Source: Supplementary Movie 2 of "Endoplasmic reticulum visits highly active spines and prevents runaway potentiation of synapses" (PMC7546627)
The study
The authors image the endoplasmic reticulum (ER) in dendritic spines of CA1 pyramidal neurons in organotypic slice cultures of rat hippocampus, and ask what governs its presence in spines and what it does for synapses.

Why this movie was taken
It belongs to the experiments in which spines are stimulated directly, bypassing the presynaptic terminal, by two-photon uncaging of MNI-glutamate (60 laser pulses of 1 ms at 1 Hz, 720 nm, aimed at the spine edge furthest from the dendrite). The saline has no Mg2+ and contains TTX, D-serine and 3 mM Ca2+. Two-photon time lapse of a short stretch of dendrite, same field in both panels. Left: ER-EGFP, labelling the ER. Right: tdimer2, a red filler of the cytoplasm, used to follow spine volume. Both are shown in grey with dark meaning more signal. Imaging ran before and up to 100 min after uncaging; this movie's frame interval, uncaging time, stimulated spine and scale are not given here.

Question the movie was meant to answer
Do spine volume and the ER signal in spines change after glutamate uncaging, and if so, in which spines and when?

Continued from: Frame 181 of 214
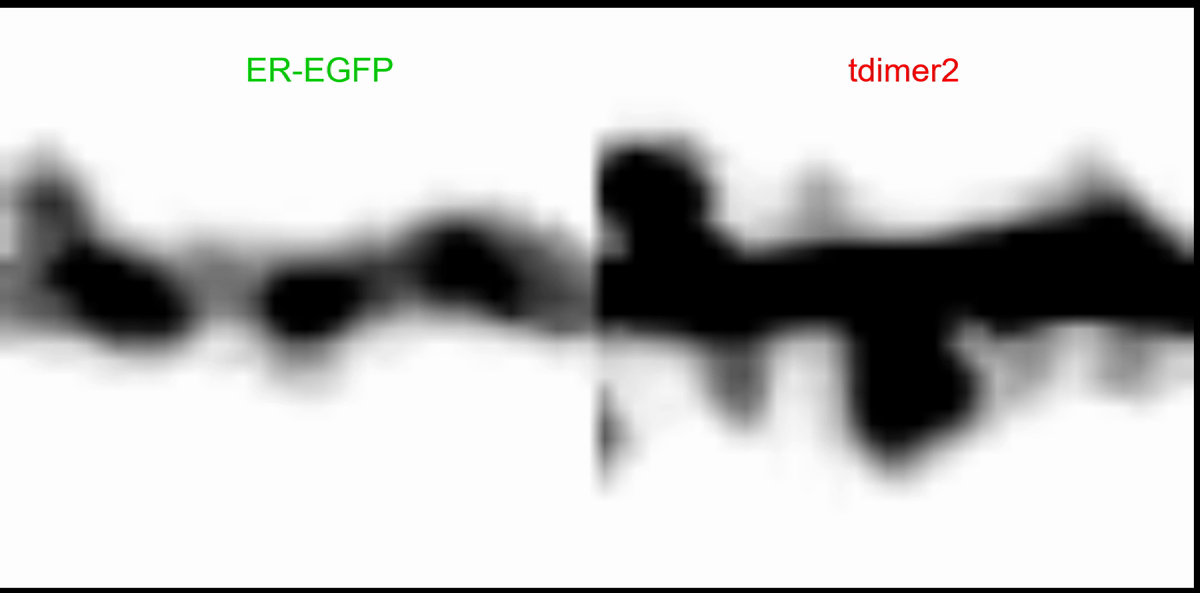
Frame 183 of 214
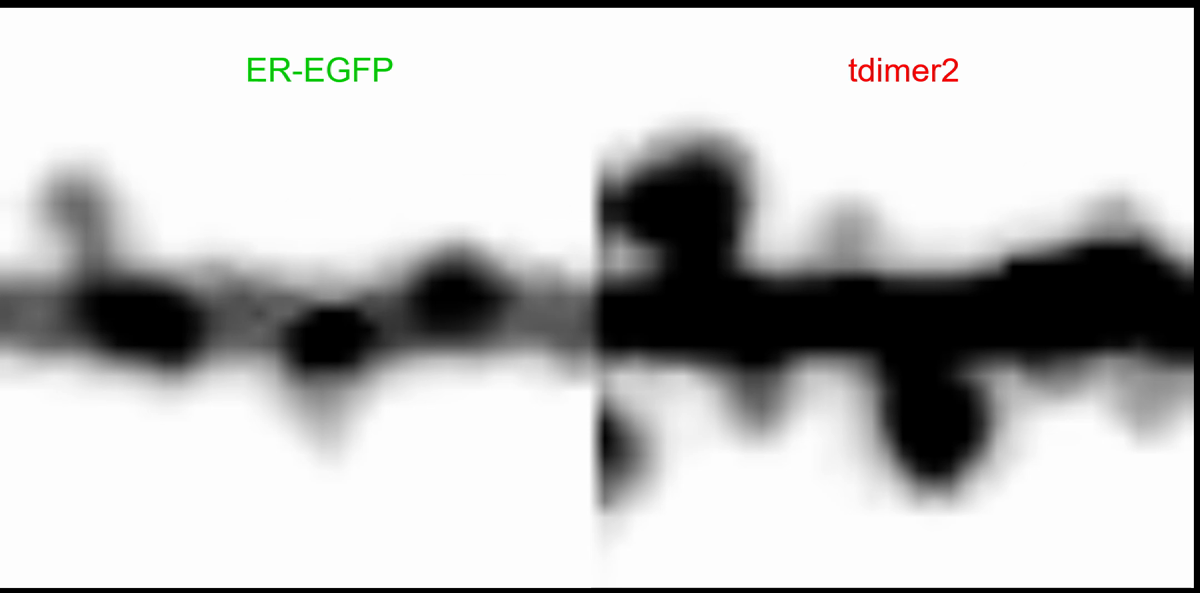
The target spine loses most of its remaining extra volume at this new time point, and its head is again about the size it had when the marker was shown. Its tdimer2-filled head is narrower, shorter and rounder. The actin that supported the swelling has probably largely been dismantled, although two small spines nearby also fade in tdimer2, so focus or tilt may exaggerate the narrowing.

ER-EGFP forms a pale, tapering wisp from the dense shaft clump at the spine's base, a little longer than the last stub and reaching past the middle of the shortened head. It is only slightly stronger than the faint stub seen before the marker and carries far less signal than the earlier spot. A thin tubule may have re-extended, or blur and a change of angle may have lengthened the stub; a second ER visit is not established.

The large unstimulated spine stands taller, and its ER is now a rounded spot in the head on a narrow stalk, consistent with a continuous tubule through the neck. The three shaft clumps persist.

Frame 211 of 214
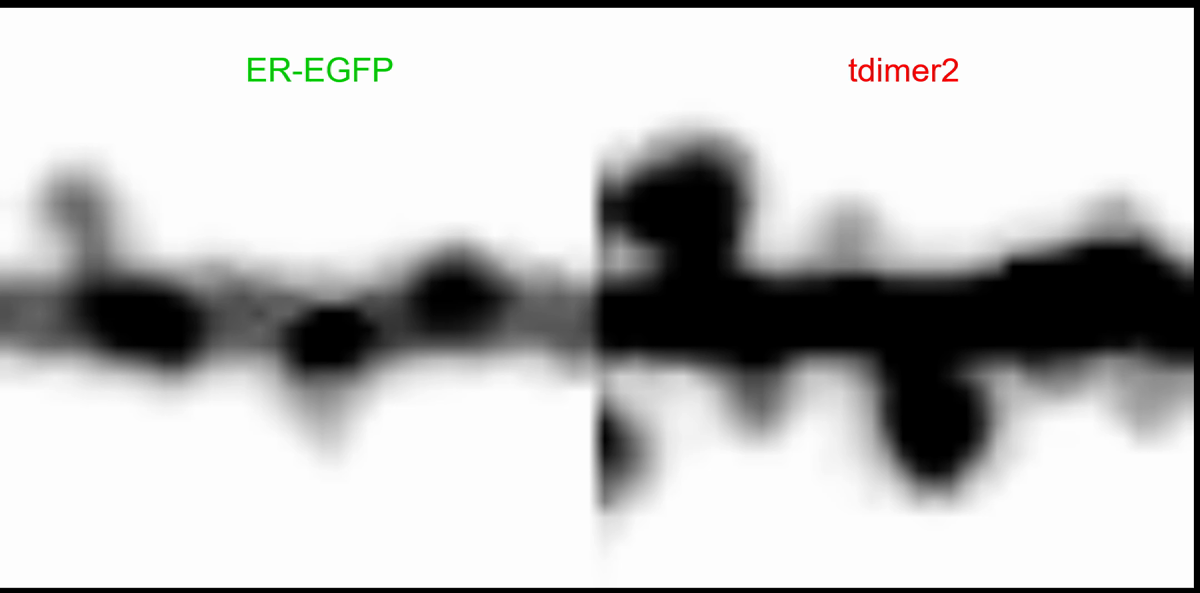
The dendrite shows no new change: the target spine keeps its rounded tdimer2-filled head and pale ER-EGFP wisp, and the shaft ER and unstimulated spines match the previous view down to the blur. This is almost certainly the same time point still on display, so it does not show that the spine or its ER has stabilised.

With the movie nearly over, the target spine's volume and ER have followed related but different courses. Its volume jumped after the marker, stayed high for two time points and then declined stepwise to about its size when the marker appeared, though still above the first image. Lasting enlargement is therefore not shown. Its ER entered as a distinct spot, spread, thinned and fell back to a basal stub while the head was still swollen; the final wisp is too close to the starting stub to count as a clear second visit. This fits one ER visit that ended before the swelling had fully gone, probably through loss of actin-based pull or anchoring. The large unstimulated spine kept some ER throughout, so ER can also persist without direct stimulation. One dendrite with few time points cannot prove that uncaging caused the ER entry, and neither label shows whether the synapse was altered.

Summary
Dendritic ER forms a continuous store in the shaft, and tubules from it enter only some spines. The movie holds seven time points, each shown for about thirty frames; their spacing in minutes is not given, and the very last frame repeats the first image. In frame 1 the prospective target spine has only weak ER-EGFP at its base. By frame 32, when a marker probably flags uncaging, its head is already somewhat broader. At frame 62 the tdimer2-filled head covers two to three times that area and holds a distinct ER spot. In other work, NMDA receptor calcium entry drives such growth through actin, and myosin V can pull ER into spines; neither process is visible here. By frame 92 the spine remains large and its ER has broadened. By frame 123 volume and ER both decline, and by frame 153 the ER is a basal stub in a still enlarged head. From frame 183 to 211 the head is back to about its size at the marker, with a faint ER wisp little stronger than the starting stub. A large unstimulated spine keeps some ER throughout, in fluctuating amounts.

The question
The movie answers this partly. Both signals increase in the probable target: between frames 32–61 and 62 its volume jumps and ER enters its head. Volume stays high at frame 92 and then falls at 123, 153 and 183, ending near its marker-time size, so lasting enlargement is not shown. In other work the same kind of stimulus gives a transient peak and then a smaller plateau (PMC6763442). ER persists through frame 92, thins at 123 and is close to its starting level from 153; any return at 183 is marginal. A small neighbouring spine also fills strongly in tdimer2 at frames 62 and 92 and then declines, without gaining ER, although tilt could contribute. No unstimulated spine combines swelling with new ER, while ER in one large spine fluctuates. Unknown intervals leave the order and timing of swelling and ER entry unresolved. In a companion control movie, ER appears in spine heads between images ten minutes apart without uncaging, so one dendrite with an inferred target and no mock-stimulated control cannot establish causation.

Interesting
First, the large ER-poor spine at the far end of the dendrite shrinks from a tall head in frame 1 to a low hump by frame 62. This could be heterosynaptic shrinkage, but shortening had begun by frame 32, so spontaneous change or tilt is equally likely. Confidence is low; compare volumetric stacks with mock uncaging.

Second, shaft ER becomes uneven, gathering by frame 153 into three clumps that persist to frame 211. One lies at the target's base, perhaps a local reservoir or branching site for spine entry. I am fairly sure of the redistribution, but not of its link to stimulation. Super-resolution imaging with sham controls could test this.

Third, swelling and ER content can separate. ER leaves the target while its head remains enlarged (frame 153), and the small neighbour fills with cytoplasm at frame 62 without visible ER. ER retention may therefore need anchoring separate from volume control. Confidence is moderate, since fine tubules could escape detection and the neighbour may have tilted into view. Faster imaging with acute myosin V inhibition after entry could separate pull from anchoring.

